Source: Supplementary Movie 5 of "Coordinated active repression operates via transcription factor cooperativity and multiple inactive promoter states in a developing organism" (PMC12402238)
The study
The authors film transcription live in early Drosophila embryos and use mathematical modelling to ask how the Snail (Sna) repressor changes promoter activity over time in the presumptive mesoderm.

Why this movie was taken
It belongs to a set of four reporter transgenes (Movies 4–7) driven by versions of the sna distal enhancer. The on-screen label is snaDistalAlt>24xMS2-y: every other Sna binding site is mutated (5 of 9). Red is His2Av-mRFP (histone, nuclei/chromatin). Green is MCP-eGFP, supplied by the mother, which binds MS2 loops in new reporter RNA; sites of active transcription appear as bright spots, over diffuse unbound signal. Single panel, ventral region of the embryo around the presumptive midline, nuclear cycle 14, beginning at mitosis. Airyscan stacks of 30 planes 0.5 µm apart, taken every 3.86 s; probably shown as a projection. Printed clock 00:00 to 48:15 (read as min:s). No scale bar.

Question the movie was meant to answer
When, where and how steadily is this reporter transcribed in the nuclei during nuclear cycle 14?

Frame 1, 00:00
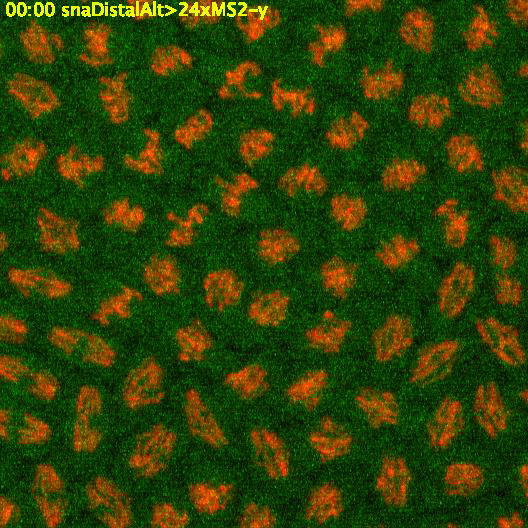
This is the ventral surface of a syncytial embryo, where nuclei divide in near-synchrony in shared cytoplasm and, in the coming cycle 14, become enclosed in cells, the ventral ones forming mesoderm that invaginates. From other work, Dorsal and Twist activate sna there through enhancers including the distal one used here. Sna protein is mainly a repressor that also occupies its own enhancers, but its role at the distal one is unsettled: in fixed embryos, negative autoregulation of sna depended on the proximal enhancer, and the distal enhancer was linked to positive feedback (PMC12135202). With five of nine Sna sites mutated, this reporter asks what partial loss of Sna binding does to the distal enhancer's output. Maternal MCP-eGFP collects on MS2 loops in nascent RNA, so each spot reports polymerases currently engaged at the transgene, not accumulated mRNA.

The nuclei are now in the mitosis that ends cycle 13. His2Av marks compact, irregular chromosome masses, probably prometaphase or metaphase, in one part of the field, while toward its edges sister sets are already separating in anaphase as paired parallel bands. This graded timing fits the mitotic waves known to sweep the syncytium. No distinct MCP spots stand on the chromosomes, and the coat protein is diffuse through the cytoplasm, as expected when condensed chromosomes are transcriptionally silent and nascent transcripts have been aborted or released. Reporter activity must therefore restart in the daughter nuclei.

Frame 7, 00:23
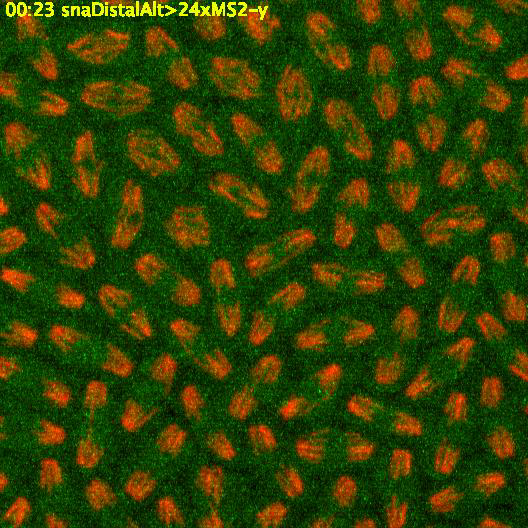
The syncytial nuclei are sweeping through anaphase, and within 23 s almost every chromosome mass has split into two sister sets. From other work, the anaphase-promoting complex drives this step by destroying securin and cyclins, so separase can cut cohesin and spindle microtubules can pull sisters apart. His2Av shows the poleward ends of each set leading while arms trail toward the midzone, giving V shapes. A few thin strands still join sisters, probably long arms not yet cleared. The wave continues: nuclei that led are now well-separated compact pairs, while those behind are only parting, and one still looks unsplit. Since the compact masses split so soon, they were most likely in metaphase rather than prometaphase.

MCP-eGFP looks slightly enriched between some separating sisters, perhaps because the spindle region excludes organelles. No sustained spot sits on the chromatin, so the reporter remains silent, as expected before chromosomes decondense and nuclei re-form.

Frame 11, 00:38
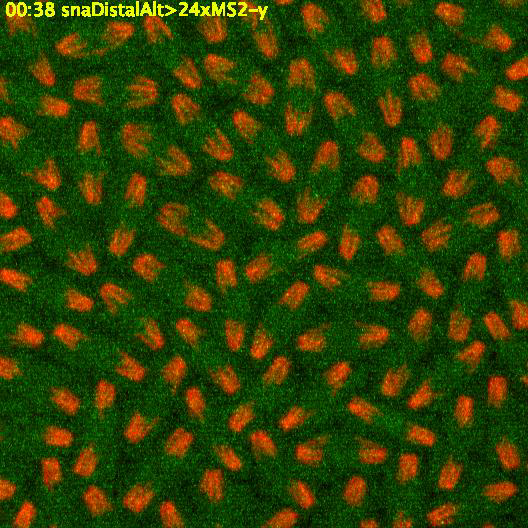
The syncytial nuclei are completing anaphase: sister chromosome sets keep moving apart while their trailing arms are drawn in. His2Av shows sisters farther apart in most pairs, with many sets now short, compact blocks. In Drosophila embryos, this later separation comes largely from spindle elongation (anaphase B), as kinesin-5 slides overlapping microtubules apart; that is probably at work here, though the spindles are unlabelled.

Most thin strands between sisters have cleared within these 15 s, supporting the earlier reading of long arms rather than lasting chromatin bridges. The mass that was still unsplit has stretched and parted into two facing V-shaped sets, still linked along one side, and another late pair also keeps a strand. These laggards put the mitotic wave's spread at only tens of seconds across this field.

MCP-eGFP remains mildly enriched between some sisters, probably in the spindle midzone. The reporter remains silent, with no sustained MCP spot on still-condensed chromatin.

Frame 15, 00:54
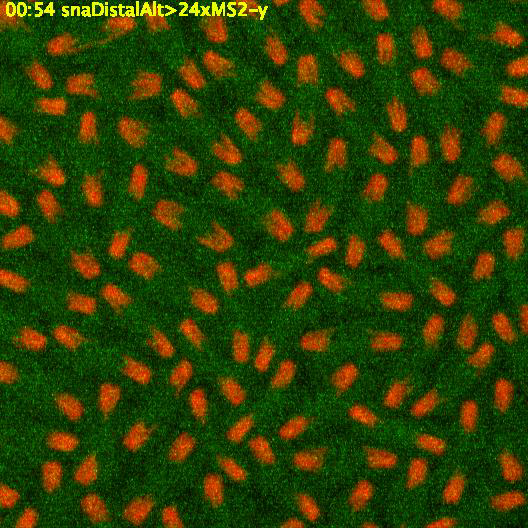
The nuclei are passing from late anaphase toward telophase, with sister chromosome sets gathering their trailing arms into short, smooth-edged blocks. His2Av shows fewer forked arms than 15 s ago. The advanced pairs have moved only about a tenth farther apart, whereas late pairs have widened by roughly a third. The leaders' spindles are therefore probably near full extension while the laggards catch up, narrowing the spread left by the mitotic wave.

The late pair that was linked along one side has now parted cleanly. The other late pair still carries a thin strand, which has stretched as its sisters separated. It outlasts the rest, so it may be a true chromatin bridge, from incompletely resolved sister DNA, rather than just a slow long arm.

The chromatin remains compact, with no clear sign of nuclear swelling. MCP-eGFP is still diffuse and faintly enriched between some sisters, with no sustained spot: the reporter has not restarted.

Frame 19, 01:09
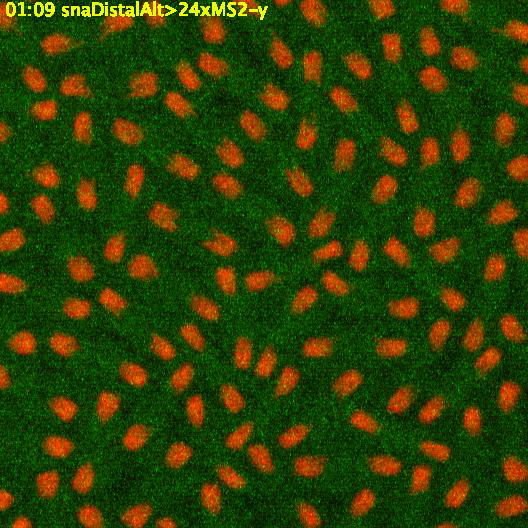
The nuclei are entering telophase, with daughter chromosome sets drawing in their last arms and rounding up. His2Av shows many angular blocks becoming smooth ovals, some slightly broader, which suggests the start of decondensation, while a few laggards keep forked arms. Around such sets, nuclear envelope and pores are probably beginning to reassemble, although neither is labelled.

The long strand in the last linked pair fades first in its middle, leaving short tails pointing toward each other that then shorten. Its sister DNA was therefore probably resolved or severed late; the strand did not persist as a bridge.

The nuclei also spread slightly away from the centre of the field, beyond the parting of individual sisters. Late spindle elongation and cortical flow could push neighbours apart this way, though a change in the embryo's surface or focus could contribute.

MCP-eGFP looks more even between sisters, as expected if spindle midzones are disassembling. No sustained spot appears, so the reporter has still not restarted.

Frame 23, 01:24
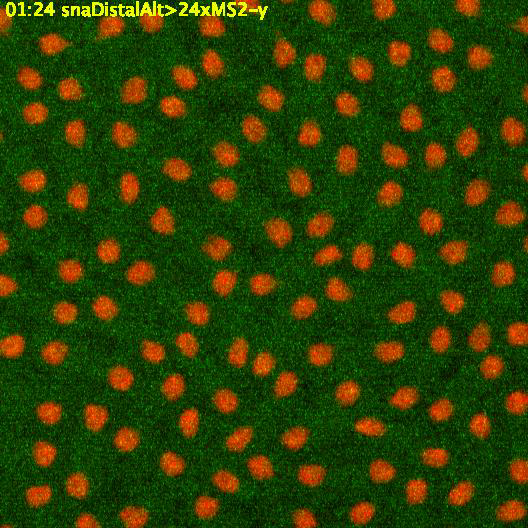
The daughter nuclei are re-forming in telophase: chromosome sets that were angular blocks 15 s ago are now mostly smooth, rounded His2Av bodies. The long axis shortens as the short axis widens, with little clear gain in overall area, so this looks more like arms being packed in and individual chromosomes merging into one mass than like full nuclear swelling. Envelope membrane is probably sealing around them, and import through new pores should then drive growth. A few laggards near one edge of the field still carry short pointed tails, so the mitotic wave's delay persists there.

The nuclei keep spreading apart across the field, and near the sides both sisters of a pair travel the same way. That weakens spindle elongation as the main cause and favours cortical or cytoplasmic flow, or a change in the embryo's surface.

MCP-eGFP is now more uniform between nuclei, without clear nuclear enrichment or a sustained spot. Reporter transcription therefore remains undetectable.

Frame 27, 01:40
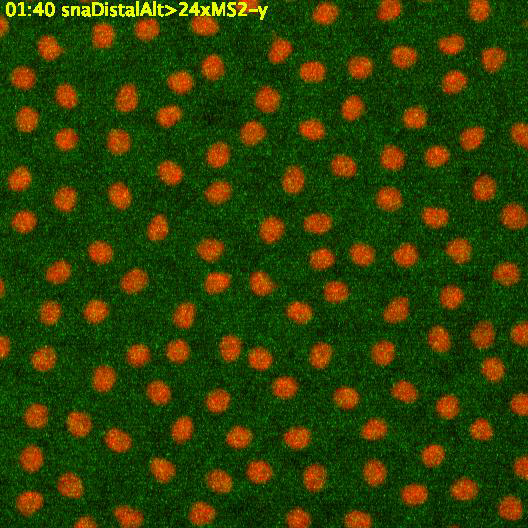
The daughter nuclei are moving from telophase into early cycle 14 interphase: the remaining ovals are relaxing toward round, and His2Av now fills them somewhat less intensely. Chromatin is probably loosening inside newly sealed envelopes, though the nuclei have hardly grown, so import-driven swelling is still at an early stage. The laggards along one edge have mostly drawn in their pointed tails, leaving only faint tips, so the mitotic wave's delay is nearly erased.

Spreading continues mainly along one axis of the field and is strongest toward one side. Some sisters there also move farther apart while crowded neighbours gain a little room. Besides bulk flow, repulsion between microtubule asters, known to space syncytial nuclei, may contribute; asters are unlabelled.

MCP-eGFP grains overlap the nuclei slightly more than before, perhaps from early entry of the coat protein, but no bright spot stands out above this noise. The reporter has therefore not detectably restarted.

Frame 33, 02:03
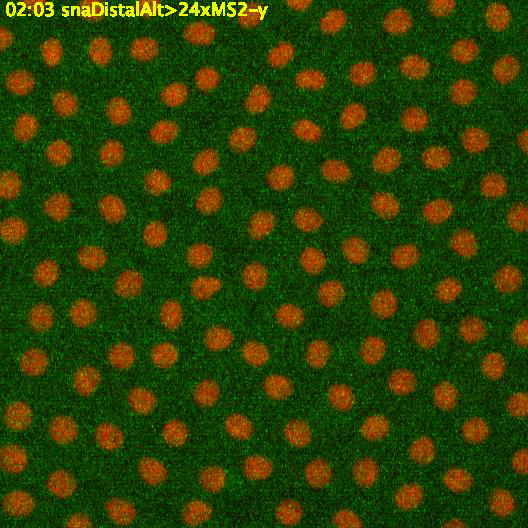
The daughter nuclei have begun to swell into early cycle 14 interphase as chromatin decondenses. Most now look about a tenth wider than at 01:40, and His2Av is dimmer within each as the same histone spreads through a larger volume. Import through newly formed pores probably drives this growth, drawing in proteins and water while chromatin loosens.

One nucleus keeps a blunt lobe on one side after its neighbours have rounded. Trailing chromatin may have been enclosed as the envelope sealed, which would make the lobe slow to even out.

Nuclei on one flank still drift outward, while others move inward along the perpendicular axis. This mixed motion favours a recoiling cytoplasmic flow, probably with cytoskeletal forces, over simple spreading; post-mitotic return movements are known in these embryos.

MCP-eGFP grain now overlaps nuclei somewhat more, consistent with early import, although dimmer His2Av also makes it easier to see. No persistent spot stands out, so reporter transcription remains undetectable.

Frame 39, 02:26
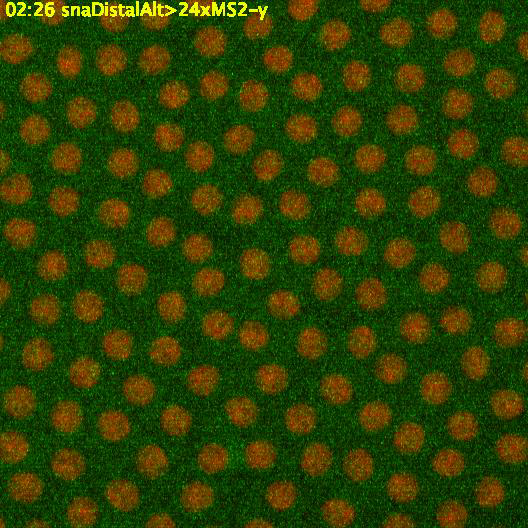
The daughter nuclei are growing and rounding as early cycle 14 interphase proceeds. Most have widened by roughly 15%, and His2Av is dimmer and more even, consistent with nuclear import and chromatin decondensation continuing together. The nucleus with the blunt lobe has drawn it in and is now a smooth oval, so the protrusion was only slow to round up.

The nuclear layer has also reversed direction. Nuclei on opposite flanks now both move toward the centre, and those along the perpendicular axis also move inward. The step from 02:11 to 02:18 looks much the fastest, but nuclear growth and His2Av dimming double in that same step, so a few seconds are probably missing from the recording and the speed peak cannot be trusted. The direction can: this coherent return strengthens the case for recoil of the shared cytoplasm and cortex over local aster repulsion, which would not favour convergence.

MCP-eGFP grain mixes further with His2Av, probably as coat protein enters the nuclei. A faint patch persists between two neighbours and travels with them, but it is diffuse and cytoplasmic, not a transcription site. No lasting nuclear spot appears, so the reporter has still not detectably restarted.

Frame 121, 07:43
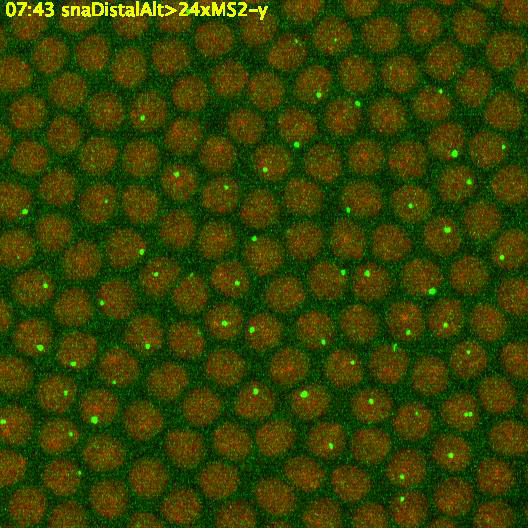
The nuclei have restarted reporter transcription, one by one rather than together. No MCP spots are evident at 03:20 or 04:07. The first few appear around 04:37, nearly four minutes after anaphase; about 15% of nuclei carry one by 05:08 and nearly half by 07:43. Many early spots brighten over the next minute or two, as expected while successive polymerases fill the MS2-yellow gene. Initiation must slightly precede detection, because the loops have to be transcribed first.

Onset is also patterned in space. By 07:43 roughly two-thirds to four-fifths of nuclei are active in a lengthwise band through the middle of the field, against about a third toward either margin. Higher nuclear Dorsal near the ventral midline could produce this, though Dorsal is unlabelled. Within the band onset is still staggered, probably by chance in enhancer–promoter activation as Dorsal, Twist and pioneer factors such as Zelda re-engage chromatin. Most active nuclei show a single spot, consistent with one transgene copy; one close doublet may be replicated sister chromatids. Spots near or just beyond the His2Av edge are probably peripheral loci seen in projection.

Nuclei have also widened by roughly a fifth, with dimmer His2Av, and pack more evenly. The nuclear spots confirm that coat protein has entered.

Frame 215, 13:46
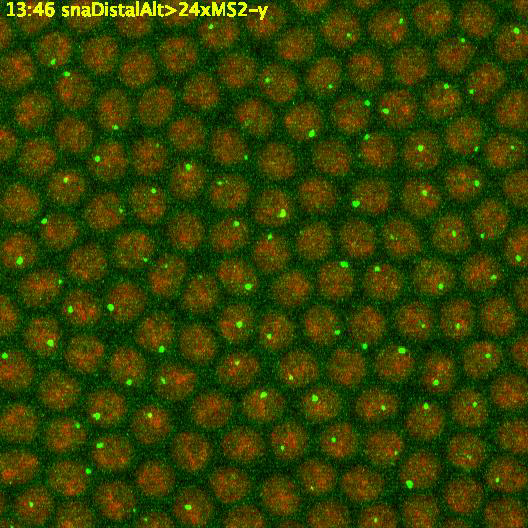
The mesodermal nuclei are now in sustained but uneven reporter transcription. Visible MCP spots have spread from about half the nuclei to roughly two-thirds or more. The central band is nearly filled, close to nine in ten nuclei, while the margins are catching up at about six in ten. Active spots are, on average, no brighter than before, although the display clips the strongest ones. The rise in activity therefore comes mainly from late nuclei joining, though stronger firing at the brightest loci could be hidden. One nucleus starts only around 09:46 and then stays on.

Individual loci follow different courses. Some remain bright throughout, one dims almost to nothing by 12:44 and partly recovers, and one fades after 08:44 and stays dark through 13:46. Such rises and falls suggest changing polymerase loading, as in bursting. Damping by Sna through its remaining sites could contribute, but chance alone could too; no collective decline is visible yet.

His2Av has changed from even to mottled, while nuclear width has hardly changed. Chromatin is probably condensing into heterochromatin, known to mature during cycle 14.

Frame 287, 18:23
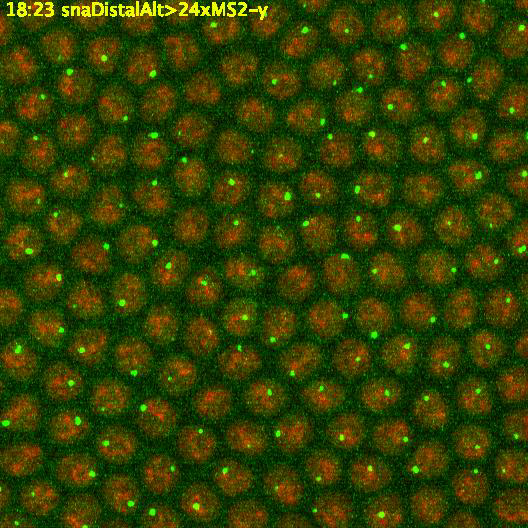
The mesodermal nuclei are approaching field-wide reporter transcription, with visible MCP spots rising from roughly two-thirds or more to the large majority. As before, the brightest spots gain little, so recruitment of quiet loci still accounts for most of the increase.

The promoters can also switch back on. One locus fires at 14:32, nearly vanishes by 15:18, returns at 16:51 and is strong again at 18:23, while a neighbour that was active through 16:51 fades to nothing. Two previously dark nuclei nearby light up only at 17:37 and 18:23, whereas several loci stay on throughout. These unsynchronised pauses of a minute or so favour bursting; Sna accumulating across the mesoderm might be expected to damp loci more collectively, and no such decline is visible. The remaining four sites may be too few, or Sna still too scarce.

One spot briefly resolves into a close pair at 17:37, probably replicated sister copies. His2Av becomes coarser, as heterochromatin probably keeps maturing.

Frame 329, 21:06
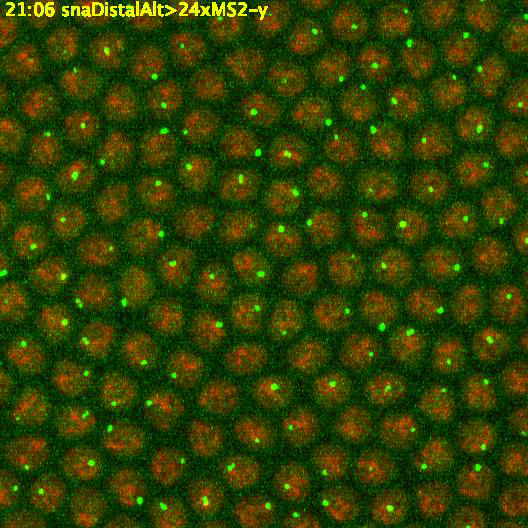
The mesodermal nuclei are now close to a plateau of reporter transcription, with loci switching on and off beneath a fairly steady field-wide output. A patch of formerly quiet neighbours has filled in with MCP spots, but elsewhere other loci have gone dark, so recruitment is now partly offset by losses. The brightest spots remain about as bright as before.

Two adjacent loci fade out over roughly 1.5 minutes, one gone by 19:48 and the other by 20:12, and stay dark. This gradual loss fits polymerases finishing their transcripts after initiation stops. Meanwhile a dark nucleus beside them fires at 19:48 and stays on, and another dim locus strengthens. One bright spot vanishes within 24 s and returns by 20:35, probably too fast for simple run-off; movement out of the imaged depth is possible.

Such opposite changes in neighbours again favour bursting over a shared rise in Sna repression. Several nuclei stay dark throughout, and occasional elongated or paired spots again suggest sister copies.

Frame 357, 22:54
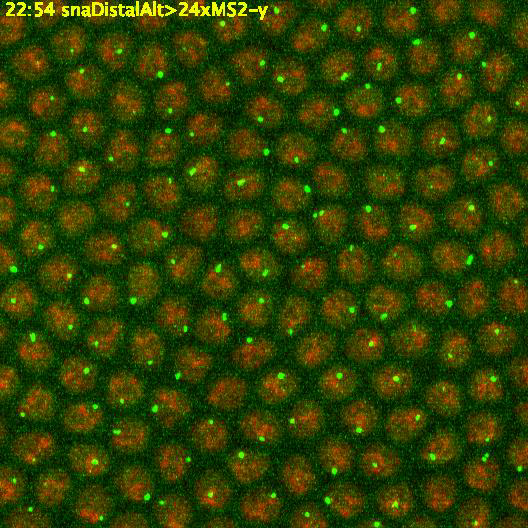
The mesodermal nuclei hold their plateau of reporter transcription while individual loci keep exchanging on and off states. A dark nucleus gains a weak MCP spot by 21:21, which stays faint at 21:36 and is bright by 22:23, as expected when a newly active promoter gradually loads the gene with polymerases. A locus two rows away with a strong, doublet-like spot dims from about 22:00 to near nothing by 22:54, while another, already weaker, is gone by 22:00. These losses fit initiation stopping and engaged polymerases running off, with the weaker locus probably carrying fewer.

Gains and losses roughly balance: several other dark nuclei have lit up, while bright spots have not clearly weakened. A neighbour next to the fading doublet strengthens over the same interval. Sna damping through the four intact sites therefore remains undetectable as a collective decline, though it could still shorten individual bursts. The nuclear layer drifts slightly together, without visible convergence toward a ventral furrow.

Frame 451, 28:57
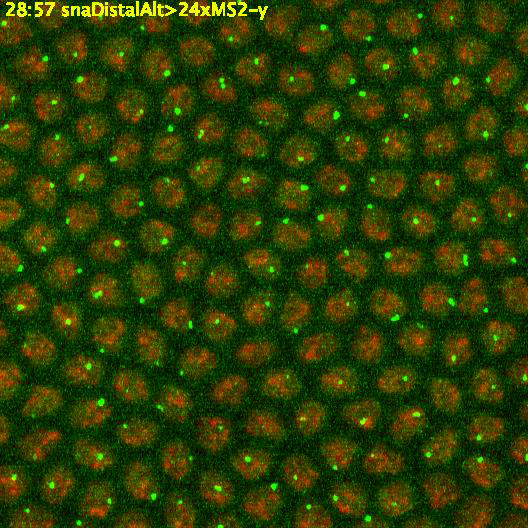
The mesodermal nuclei still transcribe the reporter across most of the field, but the balance of gains and losses may be starting to tip locally. Toward the lower centre of the field, several neighbouring MCP spots that were bright at 22:54 are now faint or absent, while elsewhere formerly dark nuclei have gained spots, so this is not a field-wide decline.

Individual promoters still behave differently. One locus is off at 23:55 and 24:57, is bright from 25:59 to 27:55, then weakens; one neighbour weakens by 24:57 and stays dark after 25:59, while another remains dark throughout. A strong locus instead dims over several minutes, longer than simple run-off would probably take, suggesting that polymerase loading fell in steps or gradually. Sna acting through its four intact sites could cause this, as could chance bursting or, for the clustered dimming, a small focus change. Only persistence or spread would favour repression.

Paired spots, probably sister copies, still appear, and no furrow is visible.

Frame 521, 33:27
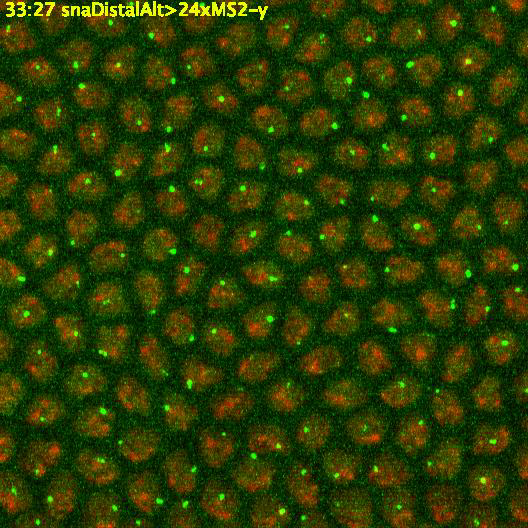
The mesodermal nuclei still transcribe the reporter in most of the field, and the quiet patch in the lower centre has filled in again rather than deepened. About three-quarters of that small group carried a spot at 28:57 and 30:14; about nine in ten or more do from 32:25 to 33:27. Two loci there that had gone dark before about 30:00 switch back on near 32:20, and another recovers weakly from 29:40, so those promoters had paused rather than shut down.

Other loci go the opposite way at the same time. One brightens slightly by 30:21, is faint by 31:54 and gone by 32:40, a pace consistent with polymerases running off after initiation stops. A few toward one flank weaken by 33:27, while a paired spot persists throughout.

The patch is therefore better explained by several neighbours pausing together, perhaps by chance, than by a growing zone of Sna repression through the four intact sites. Losses and gains still nearly balance over the field, so the plateau holds. The nuclei drift together, with no convergence or furrow.

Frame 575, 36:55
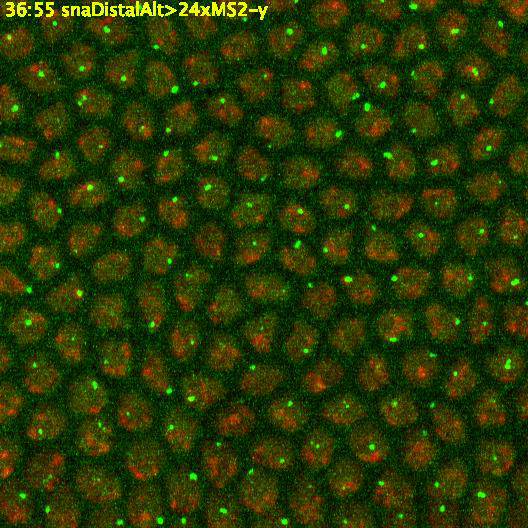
The mesodermal nuclei keep transcribing the reporter across most of the field, while quiet and active patches continue to trade places. Just left of centre, a group of neighbours that carried clear MCP spots at 33:27 are now weak or dark. Toward the other flank, previously dark or faint loci reactivate: one strengthens steadily to 35:46, another switches on at 35:46 and stays on, and a weak one becomes bright by 35:15. Other loci pulse. One builds from faint to bright by 35:15, then vanishes between 35:46 and 36:17; another almost disappears at 36:17 and is weakly back by 36:55.

The brightest His2Av dips by about 6% from roughly 36:09 to 37:18 and then recovers, so a brief shift in depth may dim some spots now. Initiation still appears reversible; Sna acting through its four remaining sites may lengthen pauses, but chance bursting could do the same.

The nuclei themselves are starting to differ. Through 33:27 they were nearly uniform in width, varying by about 5%; now the spread is about 9%, with some broad, pale nuclei among compact, mottled ones. Cells are probably beginning to differ in apical size or nuclear depth, though no outlines are labelled. The layer drifts together, with no furrow.

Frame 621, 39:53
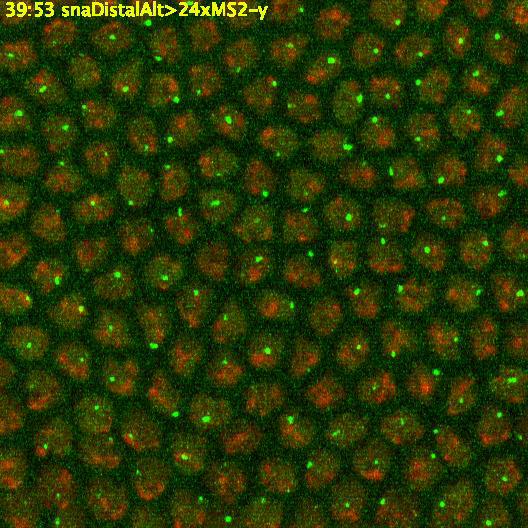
A small group of mesodermal nuclei is reactivating the reporter after a brief quiet spell, within a field where about nine nuclei in ten are still active. A nucleus with no clear MCP spot through 38:20 fires by 38:51 and is bright at 39:53. Its neighbour toward the left gains a weak spot from 38:20, and another, on its right, turns on by about 39:22. Between the last two, one locus fades over the same interval and is nearly dark by 39:22, while two loci nearby stay dark throughout.

Recovery within a minute or so suggests these promoters remained competent during their pauses, rather than being stably shut off. Several neighbours switching on close together could reflect a shared local input, but chance could also produce it. Sna, through its four intact sites, may still lengthen pauses.

Toward the left flank a few loci have dimmed or disappeared, so field-wide output looks roughly steady. The nuclei grow more unequal, their widths now varying by about 14%, which suggests that cells are individually changing shape or nuclear depth before any collective movement. The nuclear layer drifts together, without converging into a furrow.

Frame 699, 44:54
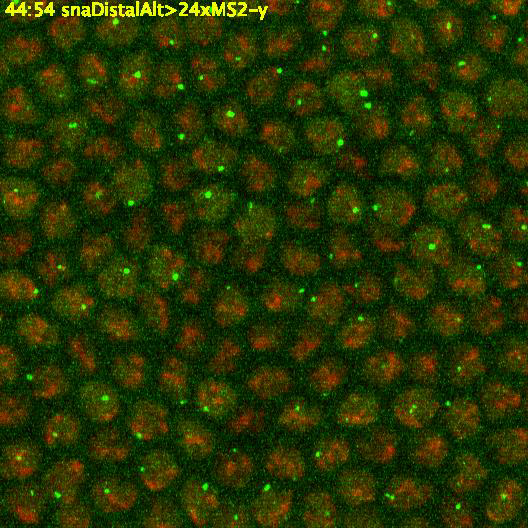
The mesodermal nuclei are now losing visible reporter activity, and the loss follows nuclear shape. The active fraction falls from about nine in ten at 39:53 to under two-thirds at 44:54. On the right, one locus dims by 40:39 and then goes dark, a neighbour is nearly off by 41:33, another fades between 41:33 and 44:00, and one that was bright through 44:00 is gone by 44:54. A nearby locus stays on throughout, though it has weakened by the end.

The nuclei have become more unequal: narrow ones with dim His2Av sit beside broad neighbours, probably because they now lie at different depths as cells prepare to invaginate. Almost nine in ten of the broadest nuclei still carry an MCP spot, against about a quarter of the narrow ones. Most of the decline is therefore probably nuclei or loci leaving the imaged depth, or a change tied to constriction, rather than a general shutdown by Sna on four intact sites or by waning activators, although a few broad nuclei are dark too.

The layer has also reversed its slow drift after about 42:30 and accelerates from about 43:45. One flank moves roughly twice as fast as the other, so the two are already converging, although no furrow is visible yet.

